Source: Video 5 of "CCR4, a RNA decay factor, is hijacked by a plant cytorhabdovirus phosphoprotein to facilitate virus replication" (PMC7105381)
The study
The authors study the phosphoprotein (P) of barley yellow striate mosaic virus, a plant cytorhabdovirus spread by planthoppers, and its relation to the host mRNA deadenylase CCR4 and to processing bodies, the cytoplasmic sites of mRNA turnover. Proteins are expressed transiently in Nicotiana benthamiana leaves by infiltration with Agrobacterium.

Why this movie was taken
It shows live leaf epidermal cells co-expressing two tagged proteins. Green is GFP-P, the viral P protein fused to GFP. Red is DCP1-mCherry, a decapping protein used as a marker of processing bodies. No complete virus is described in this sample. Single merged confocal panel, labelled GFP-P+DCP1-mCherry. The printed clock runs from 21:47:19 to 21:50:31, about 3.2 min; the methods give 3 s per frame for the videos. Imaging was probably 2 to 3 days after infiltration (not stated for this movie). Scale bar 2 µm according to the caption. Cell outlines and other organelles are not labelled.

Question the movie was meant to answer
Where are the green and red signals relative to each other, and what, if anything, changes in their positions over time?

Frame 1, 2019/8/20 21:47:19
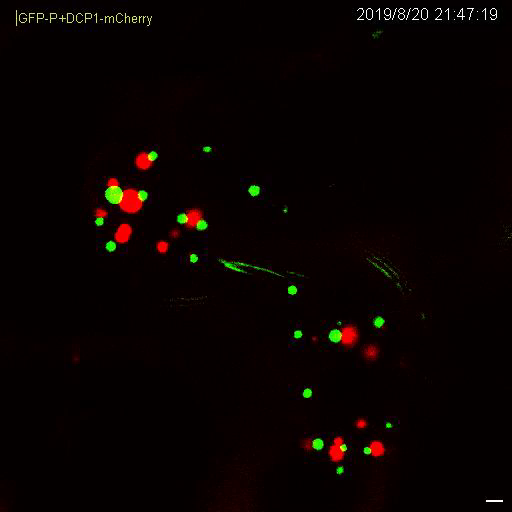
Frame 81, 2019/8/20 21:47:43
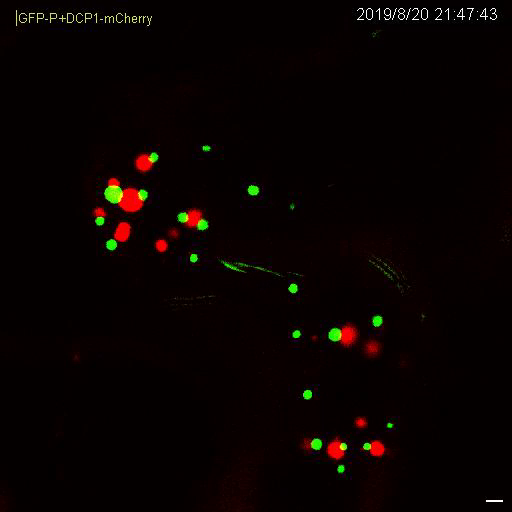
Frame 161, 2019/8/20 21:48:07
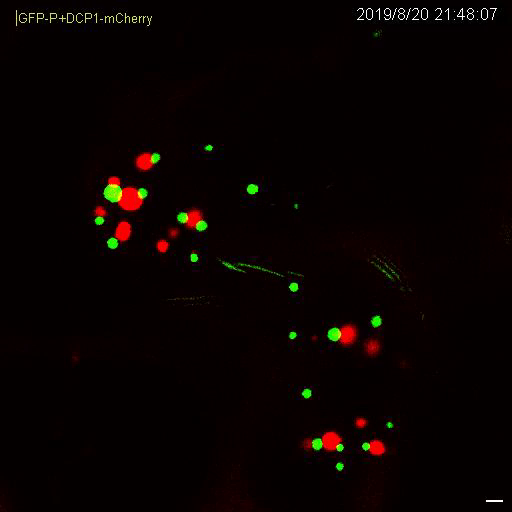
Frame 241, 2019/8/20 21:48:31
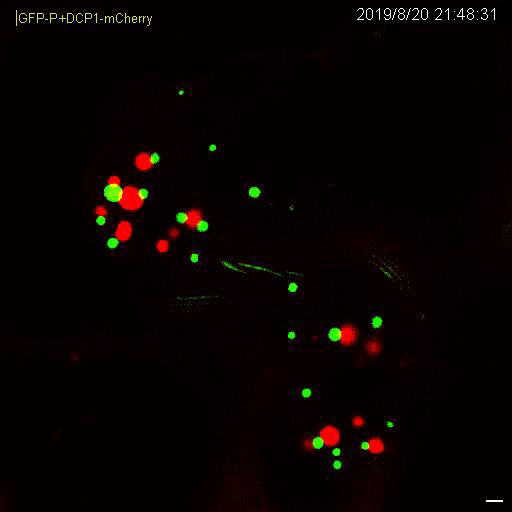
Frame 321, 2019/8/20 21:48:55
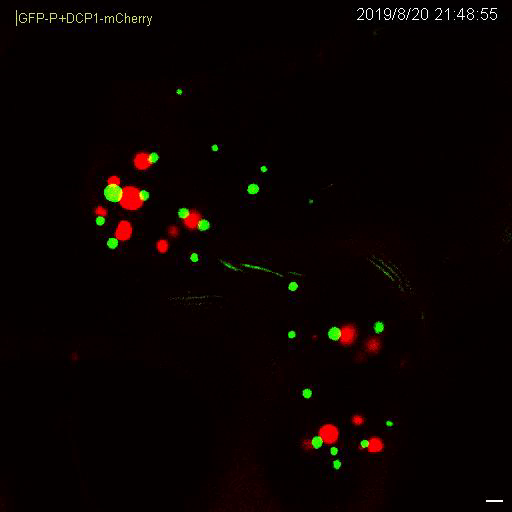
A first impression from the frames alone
A docked P body leaves its processing body, keeps no visible DCP1, and later re-docks on the same one. Seen: the small P body starts overlapped with the DCP1 body, with shared signal over much of its area. It slides to the edge and is clear by about 21:48:19 (frame 202). It then shows essentially only P signal for about 50 s, and regains a shared zone only after touching again at about 21:49:07 (frame 366). Inference: the contact is weak and reversible, and the shared signal in this small body comes from overlap or a surface layer rather than DCP1 dissolved in P. This is an internal control for exchange: long contact left no visible DCP1 behind. It also fits transient sampling of processing-body factors. Overlap in depth without adhesion could look the same.

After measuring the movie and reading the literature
Viral P body leaves a processing body, returns
In one case, a small droplet of a plant-virus protein that overlaps a host RNA-processing body drifts clear of it for about 50 seconds, loses most of the shared red marker signal, and then touches the same body again until the movie ends.

The event is real, and it is one event: 1 of 12 tracked P bodies in one movie. A P body about 0.9 um wide begins projected over a bright DCP1 body, with bright red on half or more of its pixels. The DCP1 body then does much of the moving, and the two are separated by 1-5 px (up to 0.6 um) from 54 to 105 s, 18 true images. They touch again at 108 s, the time the first reader gave, until the end.

Two tests came out partly against the reading. First, is DCP1 left behind? Core red falls from 149 to 36 and is 67 after return. That is inside the 19-41 range of seven isolated P bodies, but above all three of matching size, in 16-18 of 18 images each. The excess is not stronger on the side facing the DCP1 body, so spill is not shown to be the cause. With saturation and codec ringing, a small residue can be neither claimed nor excluded. What is shown is the loss of most of the shared red; 'internal control for exchange' is too strong. Bleaching is not the cause, as total red area rises 30%.

Second, is there adhesion? In the first contact the pair co-moves less than the P body's non-docked neighbour does with the same red body (0.19 against 0.75); after the return it co-moves more (0.66 against -0.13). Some lasting pairs score low too, so this test is weak. Contacts in the field exceed a cluster-preserving jitter null at all four times, but clearly (p 0.01 or less) at only two. The simpler null in a check overstated this. Weak reversible attachment is therefore possible and not shown.

The best reading is two separate bodies whose early shared colour is mostly overlap in depth: the centres are about 7 px apart with displayed radii summing to about 12 px (inference; 60%). Only unsaturated z-stacks could decide; none exist. The cause of movement, DCP1 transfer at low level, and any exchange of CCR4 or RNA are untested.

The paper reports distinct, adjacent, trafficking bodies and suggests a tether, perhaps CCR4. Its Fig 2C shows bodies coming together, and Fig 2 supp 2 counts CCR4 against DCP1 in still images. It does not describe a detachment and return. Non-mixing contact between viral factories and RNA granules is known for rabies virus, granule docking is established, and P granules are mobile liquids. What is left as new is one followed detach-and-return. No other opened movie labels both bodies.

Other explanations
1. Weak, reversible adhesion between immiscible condensates (first reader), about 30%; can coexist with the above. For: co-movement after the return (0.66); lasting contacts elsewhere, one pair co-moving strongly (0.61 and 0.89 in first and last windows); contacts above chance in a test that keeps the clusters (each P body jittered 5-10 px): 11/19, 9/19, 12/21, 9/19 against 7.0, 6.9, 7.2, 6.5 expected, p = 0.01, 0.13, <0.001, 0.095, so clear at 2 of 4 times. The earlier whole-field shift null (3-4 expected) overstated it by breaking clusters. Against: no co-movement in the first contact; RB slid about 5 px sideways at 114-126 s with T hardly moving. One event gives no bond strength or re-docking probability.
2. A small amount of DCP1 stays in or on the P body, about 10%. For: T redder than 3 of 3 size-matched bodies; its red is not higher on the side facing RB (near half 54, far half 60), so simple spill from RB is not shown; background at the same distance is only 15. Against: 3 of 7 isolated bodies reach 38-41, baseline red differs between bodies, no decay over 50 s, ringing.
3. Tracking or splicing error, under 1%: continuous over 65 images.
4. Bleaching or focus: rejected; total red area rises 30% and red returns on contact.

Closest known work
Nearest: PMC7105381 (source, opened): same bodies, separate and adjacent; tether proposed. New: one measured detach-and-return with the marker signal followed. 
PMC5066959 (opened): rabies viral factories and stress granules stay distinct in close contact in 3D, live imaging at 1 min; same kind, different virus, granule and host; no single-pair detach and return in the passages read. 
PMC8887900 (opened): BYSMV P granules are liquid, move and fuse on ER/actin; explains drift; no processing-body contacts in the passages read. 
PMC10978804 (opened): stress granule-P-body docking explained by weaker heterotypic binding; cites Kedersha 2005, which is not in the open collection. 
PMC8211916 (opened): review stating that stress granules and P-bodies dock transiently. 
PMC10473198 (opened): DCP1 absent from cauliflower mosaic virus factories. 
PMC4773245 (opened): GW-bodies and DCP1 bodies separate in fly embryos.

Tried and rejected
Claim of no residue at all: narrowed, since T is redder than 3 of 3 size-matched isolated bodies though within the range of all seven. Claim that this pair never co-moves (whole-movie correlation -0.06): withdrawn, since that pooled the apart phase; window by window it is 0.19, -0.10, 0.66 at 24 s lag. Several lasting pairs also give low values in these windows (for example Rd -0.44 and -0.04), so the test is weak. Whole-field shift null: replaced by cluster-preserving jitter, clear at 2 of 4 times. Spill from RB as cause of the residue: near/far halves 54/60 do not show it. A second full detach-and-return: none in 12 tracked bodies; one large P body reached the same red body and opened a 2-3 px gap for about 9 s. First tracker failed on the black last image.

